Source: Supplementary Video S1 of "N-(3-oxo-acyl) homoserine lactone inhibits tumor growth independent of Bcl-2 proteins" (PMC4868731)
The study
The authors test how C12, a quorum-sensing molecule made by the bacterium Pseudomonas aeruginosa, acts on tumour cells in culture and on tumours in mice, and which cell proteins are involved.

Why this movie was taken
It is the vehicle control (DMSO, no C12) for a set of recordings of mitochondria in live A549 cells, a human lung adenocarcinoma line. Cells were transfected with GFP targeted to the mitochondrial matrix (green), which shows the position and shape of mitochondria. They were also bathed in TMRE, a membrane potential dye, which is shown in a separate movie. Single-panel confocal time series, 60x oil objective, room temperature. The printed clock runs from 00:00 to 15:00, read as minutes:seconds; 91 frames, so about 10 s apart. The time of DMSO addition is not stated. No scale bar.

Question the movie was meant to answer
What do the shape, connections and arrangement of mitochondria look like over time in cells given only the vehicle?

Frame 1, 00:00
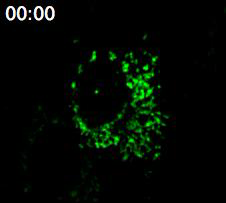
This A549 lung carcinoma cell keeps its mitochondria as a population that is constantly reshaped. In mammalian cells generally, mitofusins and OPA1 fuse the outer and inner membranes, DRP1 divides the organelles, and kinesin and dynein move them along microtubules, so the network's form reflects the balance of these activities. Matrix-targeted GFP reports where the matrix is and how it is shaped. Its import needs membrane potential, but GFP already inside does not report the current potential, which is TMRE's job. The experiment asks whether this organization holds with DMSO alone, giving a baseline against which C12 effects can be judged.

At the start, one strongly expressing cell has its mitochondria crowded around a large, mitochondria-free oval, almost certainly the nucleus. Most lie in the cytoplasm on one side and below it, perhaps near the microtubule-organizing center, while only a thin, broken row borders the opposite side. They appear as short rods, grains and partly joined clusters rather than long filaments; a thin optical section and limited resolution could make continuous tubules look broken, so this is not proof of fission. The lone spot within the nuclear outline also loads with TMRE in the companion recording of this field, so it is very likely a polarized mitochondrion above, below or in a fold of the nucleus. Faint neighbors are bright and sharp with TMRE, so they probably express little GFP rather than lying out of focus.

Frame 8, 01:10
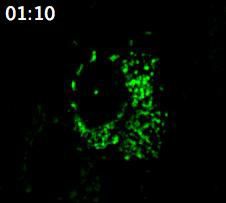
The mitochondria are moving and changing shape one by one while the cell keeps its overall layout, as expected if motor transport and tethering act on single organelles within a stable cytoskeleton. The nuclear outline and the lone spot within it barely shift, so the displacements elsewhere are not stage drift. Beyond the upper edge of the main mass, a small mitochondrion leaves the edge at about 00:20, travels outward by 00:40 for roughly a fifth of the nuclear length, then comes back more than half that way by 01:10. Opposing motors on one microtubule, or a tether pulling it back, would give such an out-and-back excursion. Its neighbor only reorients and moves a little farther out. On the sparse side of the nucleus, one irregular mitochondrion becomes a straight rod by 00:40 and stays so, through stretching or by turning into the plane.

Beside the nucleus, the branched-looking crowd now reads more as closely packed grains. Division, rounding, or rods turning end-on could each produce this; no single split can be followed, so fragmentation is not established.

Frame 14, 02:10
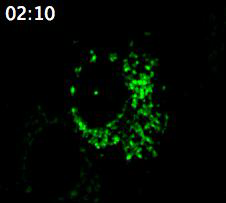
The mitochondria keep changing shape and position individually while the nucleus and the lone spot over it hold still. On the sparse side, the rod that had straightened by 00:40 folds abruptly between 01:20 and 01:30 into a compact, curled form and stays so. Shortening within about 10 s without clear separated pieces suggests recoil or bending after motor pull or tethering is released, though tilting out of the plane remains possible; it makes the earlier straightening look reversible.

Farther along that border, two mitochondria slide the same way around the nucleus, and the leading one closes its gap with the cluster below by about 01:40. A shared microtubule track or local cytoplasmic shift could carry both. Contact could precede fusion, but matrix GFP in both partners cannot show whether their contents mixed.

A thin mitochondrion at the cell's outer flank becomes visible by 01:20 and persists, having elongated or entered focus. The dense mass rearranges without dispersing, so there is no sign of network-wide collapse.

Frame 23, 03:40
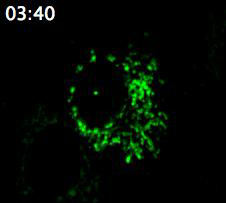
Mitochondria in the cytoplasm below and beside the nucleus are lining up into longer, outward-pointing strands, while the cell's overall layout holds. A diagonal strand in the lower mass, already traceable at 02:10, becomes clearer and longer by 02:40, and by 03:40 a second row reaches toward the thin mitochondrion on the outer flank. Faint threads also appear, from about 03:10, between the cluster under the nucleus and the main mass. Grains could be fusing, stretching along shared microtubules or tilting into the plane. The neighboring cell has brightened slowly as the strands formed, so a slow focal drift probably adds to the joined-up look. Progressive fragmentation is not what this interval shows, but fusion is not proved either.

On the sparse side, the leading mitochondrion stretches thin against the cluster around 02:20–02:40, then looks beaded and partly separated again by 03:40. That contact was therefore probably a transient touch or a fusion soon undone, though thinning below detection would look the same. The mitochondrion above it draws out a tail by 03:30 that ends in a small bead by 03:40, as a pull from one end would do before division. In the dense mass, small gaps open between mitochondria, suggesting local loosening rather than dispersal.

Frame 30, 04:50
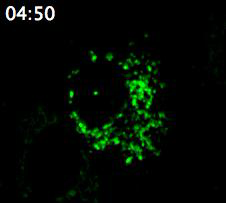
Mitochondria on the sparse side hand a small body from one neighbor to another, the clearest sequence of separation and contact so far. The bead at the tip of the upper mitochondrion's tail stands free by 03:50, joins the leading mitochondrion below by a faint link at 04:00–04:10, and is separate again at 04:20. It stays nearly still until the upper mitochondrion slides down to it between 04:30 and 04:40. Division, a brief fusion and a second contact would fit, and in HeLa cells fusion soon followed by division is common [PMC3359327]; close contact without any matrix mixing would look the same. The leading mitochondrion meanwhile creeps the same way and meets the cluster below.

Higher up, the curled mitochondrion, probably the one that folded earlier, stretches from about 04:20 and by 04:50 is a thin, dim, beaded line. Uncoiling under motor pull would thin the matrix this way; division is possible, but no clean separation is resolved.

The diagonal strand in the lower mass persists, but the row reaching toward the outer flank shortens and the thin mitochondrion there fades to faint specks, through retraction, division or tilting out of focus. The dense mass opens into a mesh with clearer gaps and a distinct outer strand while staying beside the nucleus, indicating local repacking within a stable layout.

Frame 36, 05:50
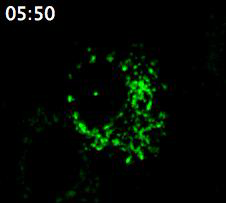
Mitochondria are now separating in some places while joining in others, as expected of a network in turnover. On the sparse side, the small body passed between neighbors stays attached to the upper mitochondrion until 05:10 and is no longer distinct at 05:20, when that mitochondrion looks longer; it then slides on toward the cluster below until 05:50. Fusion would explain the disappearance, though overlap within the optical limit would look the same. Higher up, the thin beaded line resolves by about 05:20 into two small bodies that stay apart and drift wider. Division after stretching is the likelier reading, though a thin bridge below detection could still link them. Beyond it, a small body attached to a larger mitochondrion moves clear by 05:40, another possible split or the parting of two neighbors.

Meanwhile, the row toward the outer flank becomes a more continuous arm by 05:30 and persists, so its earlier shortening was reversible. The outer strand of the dense mass is a smooth arc around 05:10–05:20, then shortens and thickens. Below the nucleus, mitochondria briefly outline a loop near 05:20 that opens into a mesh, through curling or repacking. The layout around the nucleus holds, so these local changes do not amount to network-wide fragmentation.

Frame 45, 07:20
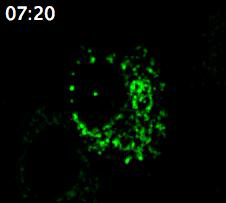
A mitochondrion on the sparse side of the nucleus makes the clearest move so far, showing that traffic there can run in both directions. It holds its place until 07:00, stretching a dim tail around 06:40. By 07:20 a compact, bright body sits farther up the nuclear border, away from the cluster below, and a small faint body lies near its old position. Motor pull on a tethered mitochondrion, followed by division, would explain this, but the fainter body could also be a neighbor entering focus. The nuclear spot stays still, so a shift of the whole cell is ruled out.

The dense mass repacks into a mesh of loops as its outer strand lengthens again and the lower loop nearly closes around 06:40–06:50. Mitochondria may be curling or joining end to end, though close apposition would look similar. The arm toward the outer flank meanwhile breaks into grains, while those beneath the nucleus separate into a row along its edge and an outer cluster. Shape remains locally reversible, without network-wide fragmentation.

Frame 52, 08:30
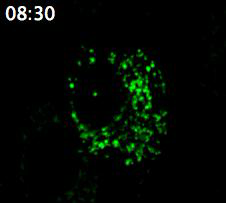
Mitochondria under the nucleus spend most of this interval linking up. By 08:00 those along its lower edge form a nearly continuous thin row, and the leading mitochondrion on the sparse side is joined to the cluster below by a narrow bridge. Both last through 08:20, consistent with stretching or end-to-end alignment along microtubules following the nuclear surface, with or without fusion. The compact body on the sparse side stays compact and creeps slightly farther up the border, so its earlier move has not been reversed. In the dense mass, the outer strand draws in while the lower loop persists.

Between 08:20 and 08:30, mitochondria across the cell suddenly look like separate grains, and the row and bridge break up. Because the neighboring cell and the nuclear spot dim in the same step, a small focus shift is the likelier cause. Simultaneous division cannot be excluded, but this step alone is not evidence of fragmentation; later frames must show whether the strands return.

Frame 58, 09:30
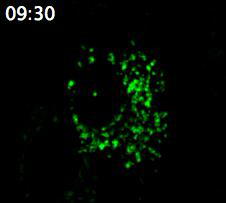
Mitochondria are partly joining up again in some places, while the thin row beneath the nucleus and the bridge on its sparse side do not clearly return. The neighboring cell also stays dim, so a lasting focus offset could still hide thin connections. The grainy look now persists, but without spreading or collapse of the layout.

On the sparse side, a faint small body meets the compact mitochondrion by about 08:50, and the pair then looks like one larger, changing body. Docking or fusion would fit, but matrix GFP cannot tell them apart. Beside the nucleus, mitochondria pack into a wedge from about 09:00, while the outer strand becomes a beaded chain by 09:10–09:20 and the lower loop loses definition, probably through local sliding and repacking.

At the top, a small mitochondrion appears near the edge at 08:50 and stands alone beyond it from 09:00, having been carried outward or brought into focus. In the lower cytoplasm, short rods sharpen by 09:20, which argues against uniform rounding.

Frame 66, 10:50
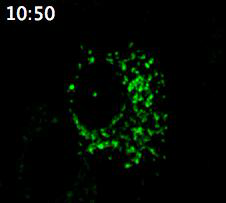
Mitochondria along the lower nuclear border join into strands again, so the grainy state is reversible there, although most of the cell stays as separate short pieces. The leading mitochondrion on the sparse side lengthens toward the cluster below by 10:10, and by 10:50 they form a nearly continuous, tapered arc. Across the nucleus, short pieces draw into a thin border row from 09:40, and bright bodies farther below link into a bar by 10:40. The neighboring cell stays dim until 10:40 and brightens only partly at 10:50, so a return to the earlier focal plane does not explain strands that formed before then; sliding and stretching along microtubules, perhaps with fusion, fits better.

The compact body higher on the sparse side rounds up and creeps back toward the cluster until 10:20, then partly reverses, as opposing motors or an elastic tether could produce. At the cell's lower edge, two mitochondria form a bent rod around 10:00–10:20 but look separate by 10:50, probably a brief contact. One at the top breaks into smaller bodies by 10:40, possibly by division. Joining and separation thus continue side by side.

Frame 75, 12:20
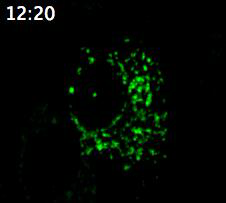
Mitochondria hugging the nucleus keep aligning into strands while others just outside them come apart, so neighbouring regions are again doing opposite things. The arc on the sparse side persists, and across the nucleus the short border pieces merge by 11:40 into a smooth, thin line that nearly meets it underneath. Higher on that side, grains also line up into a strand along the nuclear edge. Alignment on perinuclear microtubules, with or without fusion, would explain this. The neighboring cell is somewhat brighter until 12:00 and dims again at 12:10, so a changing focal plane probably helps the strands show, and the thinner, dimmer arc at 12:20 need not mean that it is coming apart. Meanwhile the bar below the nucleus breaks into separate clumps by 11:40, so that joining was short-lived, probably a loose row rather than one organelle.

In the dense mass, pieces on the outer flank consolidate into a thick rod. At the top, a mitochondrion lies farther out from 11:20 and then turns sideways, suggesting outward transport followed by reorientation. The compact body creeps back toward the lower cluster. The layout holds, without network-wide fragmentation.

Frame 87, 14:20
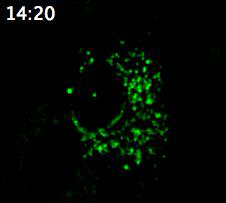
Mitochondria are again taking opposite shapes in different parts of the cell, with elongation along the nucleus and rounding elsewhere. Along the lower border beside the dense mass, a short rod and the faint beads above it draw together from about 12:40, and by 14:20 form a smooth, tapered strand curving up the nuclear edge. Stretching or end-to-end joining along a perinuclear microtubule would fit. The arc opposite persists, so this alignment is longer-lived than most contacts here. In the lower cytoplasm, pieces also merge into an upright rod by 13:20 that lasts.

Meanwhile, the thick rod on the dense mass's outer flank shortens into a knob, and the mass around it looks more granular, by contraction, division or turning end-on. The neighboring cell dims further around 13:00, so a small focus change may add to the grain. The compact body on the sparse side and a mitochondrion at the lower edge round up by 13:20; the first hardly travels after 12:20, bulges briefly at 13:50–14:00 and shifts only slightly farther down. Rounding of single mitochondria while neighbours lengthen argues against a cell-wide fragmentation response.

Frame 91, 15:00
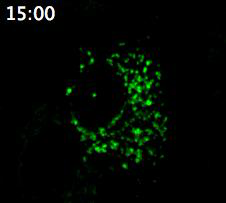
Mitochondria end the recording as they began it, reshaping one by one within a stable layout. The strand beside the dense mass thins and by 15:00 its faint, beaded upper end nearly reaches that mass, as expected if a tethered mitochondrion is drawn out along a perinuclear microtubule. The arc opposite loosens: its upper part gathers into a compact body by 14:50, with only a dim link to the piece below, through contraction or early division. The rounded body higher on the sparse side is drawn into a teardrop at 15:00, so its rounding looks reversible, though the movie ends before that can be followed. Below the nucleus, a small body at the cluster's tip stands clear from about 14:40, having parted or split.

Over the 15 minutes shown, the vehicle-treated cell keeps short, mostly granular mitochondria crowded beside and below the nucleus, with local joining and separation, no collapse, and no fragmentation that can be told apart from changes of focal plane. Matrix GFP alone cannot establish fusion rates or membrane potential, and this is one cell in one optical section.

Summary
Mitochondria in this A549 cell behave as many separately moving bodies held in a stable layout. In mammalian cells generally, fusion, division, microtubule motors and tethers set their shape and position; matrix-targeted GFP shows only the outcome. From 00:00 to 15:00 mitochondria stay crowded beside and below the nucleus, with a sparse row opposite.

Within that layout, form fluctuates. Strands extend outward through the lower cytoplasm by 03:40, then partly shorten. On the sparse side, one mitochondrion folds at 01:20–01:30, and a thin beaded line resolves into two bodies by about 05:20, probably by division. A small body separates from one mitochondrion by 03:50, touches a second at 04:00–04:10, then returns to the first and is no longer distinct by 05:20. A compact body moves up the nuclear border by 07:20. The dense mass repacks into loops around 06:40–07:20. Many strands become grains at 08:20–08:30, largely through a focus shift, but others line the nucleus again by 10:50. By 15:00 the dense mass is looser and more granular than at 03:40, although one strand along the nucleus has lengthened.

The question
The movie answers the question partly. Its identity as the vehicle control is well supported, because the companion DMSO TMRE recording shows this same cell and the C12 pair shows a different field. Mitochondria are mostly short rods, grains and small clusters, with few long strands. Their perinuclear arrangement persists (compare 00:00, 07:20 and 15:00), while apparent connections form and come apart within minutes (03:40, 07:20, 10:50). No collapse or abrupt cell-wide fragmentation is established. Separately resolved bodies rise from about 42–50 before 08:20 to about 60 after 08:30 and change little afterwards; the count follows the neighboring cell's brightness, so focal plane explains much of the late grain, and only a mild drift toward smaller pieces remains possible. In the companion recording TMRE dims by roughly 30% but stays on the mitochondria, whereas in the C12 pair it largely leaves the GFP pattern. True connectivity stays unresolved, because one optical section hides links above and below and matrix GFP cannot prove fusion. One bright cell and an unstated DMSO time limit its value as a baseline.

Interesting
First, mitochondria along the lower nuclear border keep aligned strands for minutes (10:50–15:00), while groups farther out regroup sooner. Perinuclear microtubules or other filaments may guide or tether them. I am moderately sure of the pattern, unsure of the cause. Imaging labelled microtubules and vimentin, then disrupting each, would test it.

Second, the compact body on the sparse side slides toward the lower cluster until 07:00, jumps back up the nuclear border within 20 s, edges farther up until about 09:30, slips back by 10:20, rises again by 10:40, then creeps down. Opposing motors or an elastic tether could do this. I am fairly sure of the reversals, less sure that it is one organelle throughout. Faster volume imaging with kinesin or dynein inhibition would help.

Third, the small body passed between neighbors (03:50–05:20) looks like division, brief contact and refusion; transient fusion is common in HeLa cells [PMC3359327]. I am fairly sure of the sequence, because it shows in both the GFP and TMRE recordings, but unsure that matrix was exchanged. Photoactivatable matrix GFP with z-stacks would measure mixing, and would also separate real division from focus drift in the dense mass.

